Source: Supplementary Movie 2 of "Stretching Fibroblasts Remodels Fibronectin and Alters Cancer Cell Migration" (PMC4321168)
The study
The authors use a microfluidic device with a suspended PDMS (silicone) membrane to stretch human prostatic fibroblasts from normal tissue (NAFs), and test whether mechanical stretch changes the fibroblasts and the behaviour of cancer cells cultured with them. Unstretched NAFs and cancer-associated fibroblasts are the comparisons.

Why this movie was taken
It is the stretched condition of the co-culture migration assay; a companion movie shows unstretched NAFs. NAFs on the membrane were held under a constant stretch overnight (vacuum 67.7 kPa; about 4% strain is given for the fibronectin experiments). SCC61 human head and neck squamous carcinoma cells were then loaded on top and incubated overnight before imaging. SCC61 cells carry CellTracker Green (green); NAFs have no stated label and are seen only in the grey transmitted-light image. Single panel. The methods give one image every 5 min for 12 h for migration assays; no clock or scale bar is printed.

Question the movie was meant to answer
How do SCC61 cells move, in path and direction, when cultured with previously stretched NAFs?

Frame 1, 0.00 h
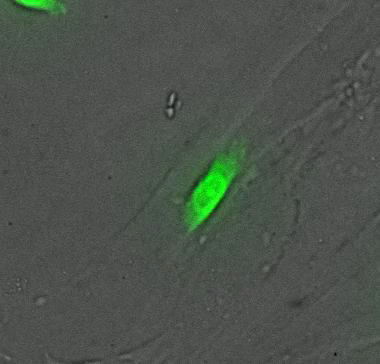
Two cell types share this membrane. Normal prostatic fibroblasts, already held under stretch overnight, form a flat layer and supply the surface on which SCC61 carcinoma cells crawl. In other work, fibroblasts under tension raise actomyosin contractility and pull on fibronectin through integrins, assembling it into fibrils. Carcinoma cells can grip such fibrils and follow them (contact guidance). The experiment asks whether earlier stretching leaves the fibroblasts able to steer cancer cell paths; fibronectin is unlabelled here, so any matrix track must be inferred.

After a night of co-culture, the central SCC61 cell has attached, spread and elongated into a spindle. CellTracker Green, retained in the cytoplasm of living cells, is brightest over the thick cell body, around a mottled oval that is probably the nucleus. It fades into a broad, thin extension at one end, whereas the other end tapers to a point. That asymmetry suggests a lamella in front and a tail behind, but one frame cannot establish direction. The cell's long axis runs roughly parallel to the faint fibroblast edges and fibre-like lines around it, so it may already be aligned with its neighbours or their matrix. A second SCC61 cell, only partly in view, lies at a different angle, so alignment is not uniform.

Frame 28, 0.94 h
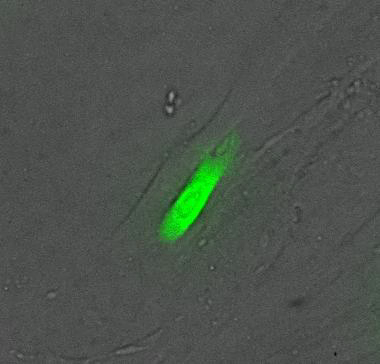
The central SCC61 cell is crawling, and its travel shows that the earlier front-and-tail guess was backwards: the formerly pointed end leads, and the broad, thin extension trails. The leading end fills out into a blunt, dye-rich front and advances steadily along the cell's axis, with the probable nucleus following. The far end stays almost where it was, thinning to a ragged, knobbed strand by 0.77 h and a faint, wrinkled sheet by 0.94 h, so the cell lengthens. Probably actin-driven protrusion and new adhesions extend the front while actomyosin pulls the body forward against rear adhesions that have not yet let go.

The path runs nearly parallel to the adjacent fibroblast edge, consistent with contact guidance, though persistence along the cell's own axis would look the same. The body's stronger CellTracker signal probably reflects thicker cytoplasm or a focus change, since the cell cannot make more dye. The second SCC61 cell is still in view at 0.66 h and wholly gone at 0.70 h, a single imaging step. That is far quicker than the central cell crawls, so it probably retracted its margin rather than migrated away.

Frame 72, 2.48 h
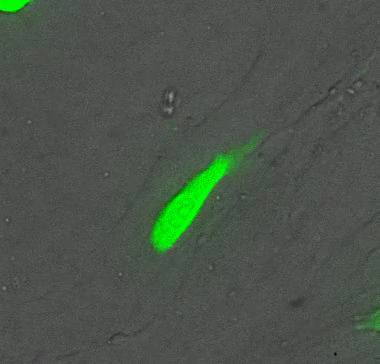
The central SCC61 cell has nearly stopped translocating and is now pulled out between two active ends. The blunt end and probable nucleus creep only slightly farther, while the supposed tail reorganises: its wrinkled sheet fans out, splits into two prongs by 1.47 h, and keeps both until 2.37 h, when one has already begun to shorten. By 2.48 h, two imaging steps later at most, that prong is gone and the other reaches past the sheet's old limit toward a neighbouring fibroblast edge, roughly in line with it. The earlier picture of a passive tail held by old adhesions is therefore incomplete, because this end also protrudes.

Probably the prongs compete for actin and membrane, and the one with firmer adhesion, perhaps on fibroblast or matrix, survives while tension retracts the other. With two ends opposing each other, the body narrows behind the surviving prong and net movement stalls; a reversal is possible but not yet seen.

The fibroblast edge beside the cell also shifts and partly fades, so the substrate is itself moving. One SCC61 cell enters from the fibroblast-rich side with a ragged, streaked margin. Another appears from 2.30 h where the second cell left view, so it may be that same cell returning.

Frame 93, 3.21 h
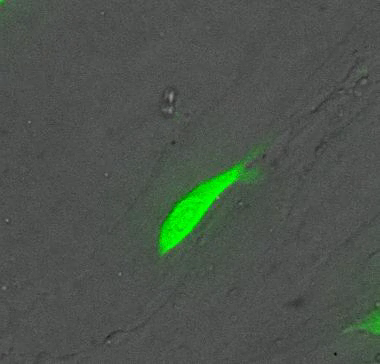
The central SCC61 cell is shifting its polarity toward the former tail, although the probable nucleus has barely moved, so this is a possible prelude to reversal rather than a reversal. The formerly leading blunt end stops advancing, narrows from about 2.86 h and comes to a point by 3.21 h. Meanwhile dye-rich cytoplasm pushes into the neck at the other end. The surviving prong stays extended, tilts slightly and thins, and a second, fan-like protrusion appears beside its base, faint at 3.07 h and clear at 3.21 h. The prong competition described earlier was therefore not settled.

Probably actin assembly is waning at the old front while contractility narrows it, and the opposite end keeps testing for adhesion. The cell's axis also turns slightly toward the line of nearby fibroblast edges, consistent with contact guidance but not proof of it. Those edges keep remodelling; one beside the cell fades. Of the neighbouring SCC61 cells, one has almost left view and the other extends a pointed process inward.

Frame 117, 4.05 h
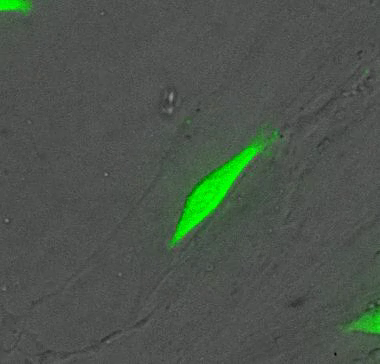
The central SCC61 cell has now reversed: its body and probable nucleus move steadily back toward the former tail, confirming the polarity switch that was only possible at 3.21 h. The prong and fan coexist until 3.35 h; the prong then withdraws within about five minutes, and by 3.49 h one broader lamella dominates, with only a faint trace of the fan beside it. This lamella turns toward the nearby fibroblast edge and lengthens by 3.77 h, then becomes a ragged fan.

The lamella's outer limit ends only slightly beyond the old prong's reach, while dye-rich cytoplasm fills the neck behind it. The cell is therefore mainly drawing its body into ground already probed, probably by actomyosin pulling on adhesions there. The old front tapers into a tail that slips forward about half as far as the body, suggesting it is still partly attached.

The cell straightens along the fibroblast edge and heads back along it, so any guidance here sets an axis rather than one direction; drift of the moving fibroblasts may contribute. By 3.49 h an SCC61 cell extends into view where a neighbour had just withdrawn, so it is probably that neighbour protruding again.

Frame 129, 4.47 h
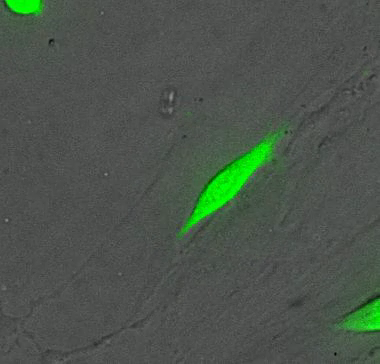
The central SCC61 cell continues its reversed run and now breaks new ground instead of only refilling ground already probed. The probable nucleus and body shift steadily along the axis, the lamella tip gains a little distance toward the fibroblast edge ahead, and the tail slips forward gradually, narrowing to a fine point. That gradual slip suggests rear adhesions releasing piecemeal under actomyosin tension, rather than one abrupt detachment.

Steering is still being settled at the front. The ragged fan sends out a faint side lobe, clearest from 4.26 to 4.40 h; by 4.47 h the lobe has almost faded and a single tapered lamella points along the fibroblast edge. Probably the better-anchored protrusion again wins, which fits contact guidance, though the cell's own polarity could also explain it.

The neighbouring SCC61 cell with the ragged margin presents a smooth, rounded contour from 4.40 h, with only a small fringe remaining. It may be retracting or rounding before division, but most of it lies out of view.

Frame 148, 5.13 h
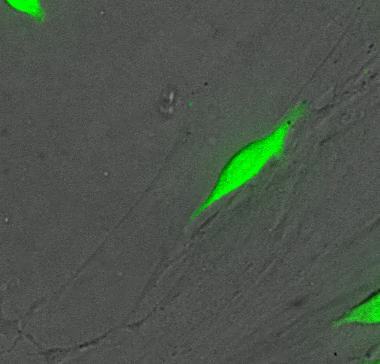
The central SCC61 cell keeps moving in its reversed direction in a front-first, rear-later cycle. The tapered lamella narrows to a spike by 4.67 h, then lengthens as a thin, dye-poor ribbon, while the tail barely moves until about 4.81 h. The tail then slips forward, fastest by 5.13 h, as the probable nucleus advances steadily. Probably actin pushes the ribbon out, new adhesions hold it, and actomyosin tension pulls the body up until the rear adhesions give way.

A blunt shoulder forms beside the ribbon's base by 5.13 h, perhaps another minor protrusion, but it does not redirect the cell. The ribbon points along a fibroblast edge or fibre that has become clearer ahead, which fits contact guidance, though refocusing could have revealed that line.

The neighbour that had rounded extends a pointed process from 4.67 h and keeps it, so the smooth contour at 4.47 h now looks like temporary retraction rather than rounding before division.

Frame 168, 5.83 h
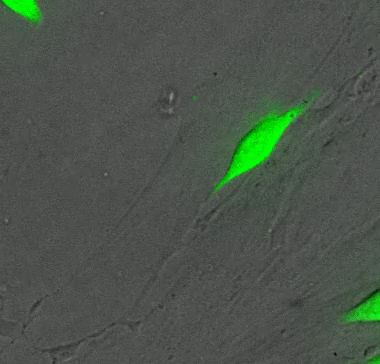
The central SCC61 cell is now in the catching-up half of its cycle: the tail slips forward steadily, covering about twice the distance the front gains, so the cell shortens and its body becomes more compact. Probably actomyosin tension is pulling the rear off its adhesions while the leading ribbon holds. The ribbon's tip creeps until about 5.65 h, then gains more by 5.83 h, becoming thinner and dye-poor along the fibroblast edge ahead.

The shoulder noted at 5.13 h is absorbed by 5.48 h, supporting its reading as a minor protrusion. A faint, diffuse bulge then appears on the opposite flank from 5.72 h; it may be a thin new lamella or out-of-focus cytoplasm.

A line continues behind the tail, perhaps the fibroblast edge the cell has been following, perhaps a retraction fibre. Another fibroblast edge, farther from the cell, fades along much of its length, by remodelling or loss of focus. The neighbour with the pointed process holds it almost unchanged, so its rapid retraction and re-extension an hour earlier has given way to a stable attachment. A further SCC61 cell edges into view beyond the fibroblast layer.

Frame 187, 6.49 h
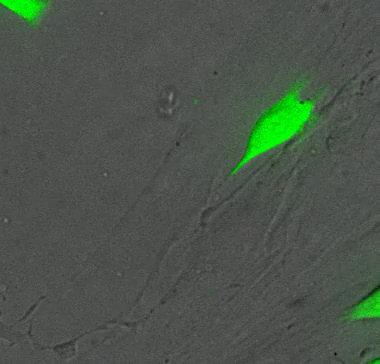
The central SCC61 cell is splitting its front: a second protrusion grows beside the leading ribbon while the body keeps advancing. The faint flank bulge, left open at 5.83 h, sharpens by 6.03 h, sends out a thin prong by 6.14 h and fills with dye-rich cytoplasm by 6.49 h, so it was most likely a new lamella. Meanwhile the ribbon's tip gains little and its outer part fades, leaving a notch between two nearly parallel prongs. From about 6.14 h a third, dye-poor fringe spreads from the flank that faces the fibroblast edge. Probably actin assembly and membrane are being shared among these sites, with the newer prong gaining most, but no site has clearly won.

The tail slips forward throughout, fastest between about 6.14 and 6.38 h, then pauses. It gains more than the front does, so the cell becomes shorter and broader, consistent with actomyosin contraction outpacing protrusion. Both prongs still point roughly along the neighbouring fibroblast edge, so this competition has changed the cell's front without yet turning its path.

From 6.38 h, the SCC61 neighbour with the pointed process broadens its tip into a fringe and extends it inward, resuming protrusion.

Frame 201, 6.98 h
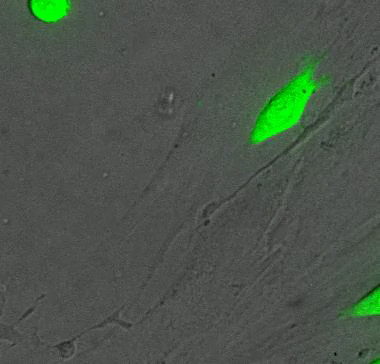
The central SCC61 cell releases its rear: the drawn-out tail shortens slowly at first, then collapses into the body between 6.66 and 6.80 h, most of it within a single five-minute step. This is faster than the earlier piecemeal slipping, as if the last strong rear adhesions gave way under actomyosin tension. The cell becomes a compact diamond and its front keeps gaining ground.

The newer prong now leads. The notch narrows by 6.66 h and is nearly filled with dye-rich cytoplasm by 6.80 h, while the older ribbon's site keeps only a small, dye-poor side protrusion. The fringe facing the fibroblast edge withdraws as the tail collapses and a gap opens along that flank, leaving a pointed corner that may still be tethered there. The cell's axis has tilted slightly off the edge, so close contact with it is not needed to keep moving. The edge itself becomes sharper and more continuous, through tensing, uncovering or refocusing.

Across the sparser area, an SCC61 neighbour withdraws its ragged margin and rounds into a smooth ball by 6.80 h. Mitotic rounding or loss of adhesion could explain this; no division is visible, and its similar smooth contour at 4.40 h was undone within about 15 minutes.

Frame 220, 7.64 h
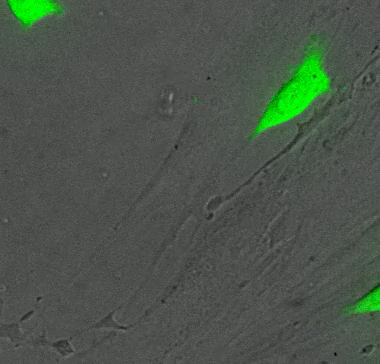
The central SCC61 cell goes on crawling while rebuilding a two-sided front. The side protrusion, a thin strand reaching toward the fibroblast edge at 7.19 h, thickens with dye-rich cytoplasm from 7.33 h and becomes a blunt shoulder by 7.64 h, while the leading lamella stays faint and gains ground ahead. The side site was therefore not finished when the newer prong took the lead. Probably actin assembly continues at both, keeping the front wide and the direction unsettled. The tail tip lags behind the body and draws out again, suggesting renewed rear anchorage.

The pointed corner smooths away by 7.33 h, and a small spur stands on the fibroblast edge opposite it. A released tether could explain this, as could a fibroblast protrusion. The fibroblast's rounded end also slides in the cell's direction, so carriage by moving fibroblasts may contribute.

The rounded SCC61 neighbour stays a ball until 7.05 h, flattens by 7.15 h and sends out pointed processes from 7.33 h, so it has respread after roughly 20 minutes. So brief an episode, in a cell that showed a smooth contour once before and recovered, fits temporary loss of adhesion better than division, although division hidden outside the field is not excluded. In other work, interphase cells round up through actomyosin contraction after partial loss of adhesion (PMC10165398).

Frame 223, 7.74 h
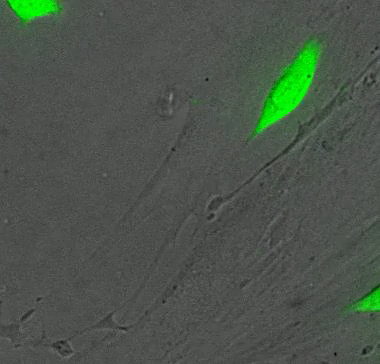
The central SCC61 cell abruptly gives up its side protrusion and returns to a single-axis spindle. The blunt shoulder facing the fibroblast edge is gone by 7.74 h, leaving a smooth convex flank. Dye-rich cytoplasm now fills the base of the remaining lamella, although its faint outer limit gains no ground. Losing the shoulder within minutes points to weak adhesion there, with actomyosin contraction probably pulling it in as its actin support failed. The two-sided front at 7.64 h was therefore short-lived.

The body swings slightly away from the fibroblast edge and the gap along that flank widens, while the tail stays in place as a fine tip, probably still anchored. This is repolarisation rather than forward travel, and it takes the cell's axis further off the edge, weakening the case for strict contact guidance. The fibroblast's spur stays put.

The SCC61 neighbour across the sparser area also shortens its pointed processes and pulls back its margin, so its respreading is not steady.

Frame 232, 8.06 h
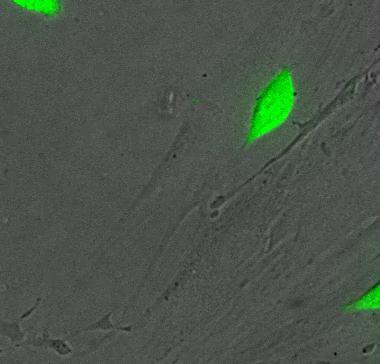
The central SCC61 cell loses its leading end: the front collapses abruptly by 7.81 h and then creeps back, tapering from a blunt end to a point. The remaining lamella was therefore no more durable than the shoulder lost before it. Probably its adhesions failed and actomyosin contraction hauled it in, turning the spindle into a compact teardrop. The body shifts toward the former tail, whose tip stays put until late and gains only slightly by 8.06 h. A second polarity reversal may be starting, but recoil toward a still-anchored rear explains most of this.

The fibroblast's rounded end does not follow this retreat, so carriage by the fibroblast is unlikely here. Its spur lengthens and bends toward the cancer cell, favouring an active fibroblast protrusion over a released tether.

The SCC61 neighbour across the sparser area retracts further and loses its pointed corners, while another SCC61 cell beyond the fibroblast layer slightly extends its process, so the retraction is not shared by all.

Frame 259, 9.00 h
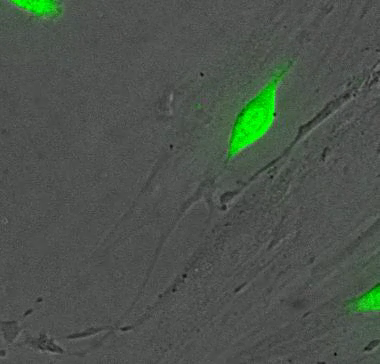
The central SCC61 cell has reversed a second time: its body and probable nucleus move steadily toward the former tail, and that end advances well beyond its 8.06 h position. Recoil toward a fixed anchor would have stopped there, so the recoil explanation weakens. The pointed end heads for a fibroblast process that becomes clearer ahead, with a faint line now spanning the gap; this may be a guiding contact or simply improved focus.

The opposite end retracts until about 8.37 h, then sends out a thin, dye-poor extension that passes its earlier limit by 9.00 h. Because its tip moves outward, it is probably an actin-driven protrusion rather than only a trailing strand. The cell lengthens and is bipolar again, as at 2.48 h, but here the body keeps moving.

The fibroblast's rounded end slides the opposite way, arguing against carriage, and its spur shrinks by 8.23 h, leaving a blunt corner by 9.00 h. Across the sparser area, the SCC61 neighbour regains a ragged fringe, suggesting renewed protrusion.

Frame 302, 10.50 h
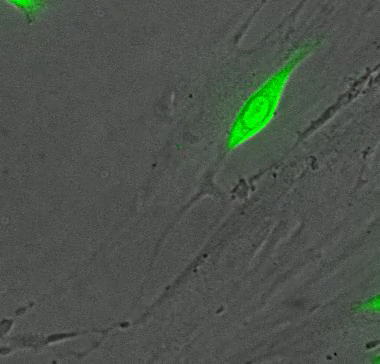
The central SCC61 cell has ended its second reversal and is turning back toward the thin extension, although its body has barely travelled. The pointed end holds its place until about 9.3 h, then gives ground slowly, while the probable nucleus creeps the other way. The extension lengthens throughout, fastest until about 9.49 h, and dye-rich cytoplasm fills its neck by 10.50 h. Sustained outgrowth supports its reading as an actin-driven protrusion that probably now outpulls the opposite end.

The line joining the pointed end to the fibroblast process persists as that end withdraws, so it could be a cell contact or a retraction fibre under tension. The extension tilts the cell's axis closer to the nearby fibroblast edge, again compatible with guidance along an axis. That edge breaks up beside the cell by 10.26 h and its rounded end becomes knobbly, suggesting fibroblast remodelling, although focus may contribute. On the other flank, a new fibroblast process enters beside the extension from about 9.8 h.

Among the neighbouring SCC61 cells, one largely leaves view with a short pointed process, another withdraws and narrows its process, and a third, in view at the same place from 5.13 to 7.02 h, returns from 9.84 h.

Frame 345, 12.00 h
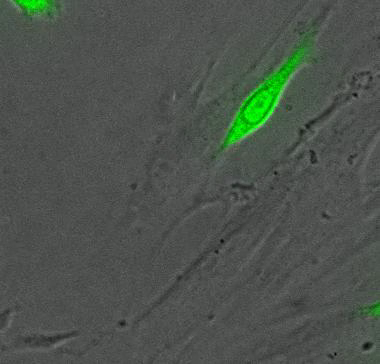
The central SCC61 cell stalls between two competing ends, so the turn suggested at 10.50 h has not become a run. The probable nucleus creeps only slightly toward the extension. Dye-rich cytoplasm thickens the neck there and the tip frays into a small fan, but gains little ground. From 11.23 h the pointed end sends out a fine, dye-containing tip, so it has stopped withdrawing and is probably protruding again. Opposed traction at two anchored ends would explain the longer, slimmer spindle.

The fibroblast branch that met the line from the pointed end fades by about 11.23 h, yet that end regrows along the same course, so a visible link is not required. On the opposite flank, a fibroblast process slides steadily past the nearly stationary cancer cell, again arguing against carriage.

The neighbour across the sparser area nearly leaves view, then returns with a ragged fringe by 11.76 h. The central cell ends still lined up with the axis it has shuttled along, but one cell cannot show that earlier stretching of the fibroblasts set that axis.

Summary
SCC61 carcinoma cells crawl over a living, moving fibroblast layer by coupling protrusion and adhesion at the front to contraction and release at the rear. Actin, myosin and adhesions are unlabelled, so that mechanism is inferred. The central cell advanced until about 1.3 h, then stalled by 2.48 h as both ends became active. Its polarity shifted by 3.21 h and it had reversed by 4.05 h. It then made its longest run, to about 7.64 h and about one and a half starting cell lengths, while competing front protrusions appeared and were lost. Its tail collapsed into the body between 6.66 and 6.80 h. Its side protrusion was lost by 7.74 h and its leading end by 7.81 h, in successive images, and a second reversal by 9.00 h gave back about a third of the run. It turned tentatively again at 10.50 h and ended at 12.00 h as a slow, two-ended spindle, about one starting cell length from its origin. Fibroblast edges slid, thinned and fragmented nearby, while neighbouring SCC61 cells retracted and respread, one rounding up for only about 20 minutes.

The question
This movie answers partly. With previously stretched NAFs, the one SCC61 cell that can be followed throughout moved back and forth along an axis roughly parallel to nearby fibroblast edges, with a clear net shift. Frames at 0.00, 4.05 and 6.49 h show the axis and the long run; 7.74 and 12.00 h show the later return. Its positions spread nearly six times farther along that axis than across it. Contact guidance fits, but the cell left the edge by 7.74 h and kept an oblique spindle shape, so strict edge-following is not supported. In other work, head and neck carcinoma cell clusters move faster and more directionally on fibroblast-derived fibrillar matrix than on plastic (PMC5253696).

In the unstretched companion movie, the SCC61 cell beside a single fibroblast stays nearly round (length to width about 1.1, against about 3.5 here) and wanders. Over half-hour steps its path is no shorter than here, if the two movies share a scale as a common fixed mark suggests. However, its net shift is about a tenth of its path, against nearly half here, and its successive steps tend to turn back rather than persist. The contrast is therefore in shape and direction, not in how much the cells move. It rests on one cell each, and the companion has far fewer fibroblasts in view, so stretch cannot be separated from fibroblast density or from how well each cancer cell had spread.

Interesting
First, the cell reverses by exchanging front and rear instead of turning. Nearby fibres may set an axis while adhesion strength at each end sets the direction. The reversals are clear; this cause is moderately likely. Imaging actin, myosin and paxillin in SCC61 cells, with fibronectin labelled or removed, would test it.

Second, the fibroblast edge beside the cancer cell draws into a thin strand by 7.74 h and is broken and knobbly by 12.00 h. Focus drifts slowly through the movie, but the strand's end also recedes from its knob, so the remodelling is fairly certain. The unstretched companion fibroblast also draws its ends into dark, knobbly tips, away from the SCC61 cell, so neither stretch nor cancer cell contact is needed; ordinary rear retraction or light damage would fit. Labelled NAFs imaged with and without SCC61 cells, and at lower light dose, would separate these.

Third, a small speck with CellTracker-like signal lies apart from any SCC61 body from about 2.2 h to nearly the end, and is not seen to leave one. After about 9.5 h it drifts the same way as the fibroblast process moving nearby, so a fibroblast may be carrying it. It could be a shed fragment, dye transfer or debris; confidence is low. A membrane reporter in SCC61 cells and labelled NAFs would test transfer.

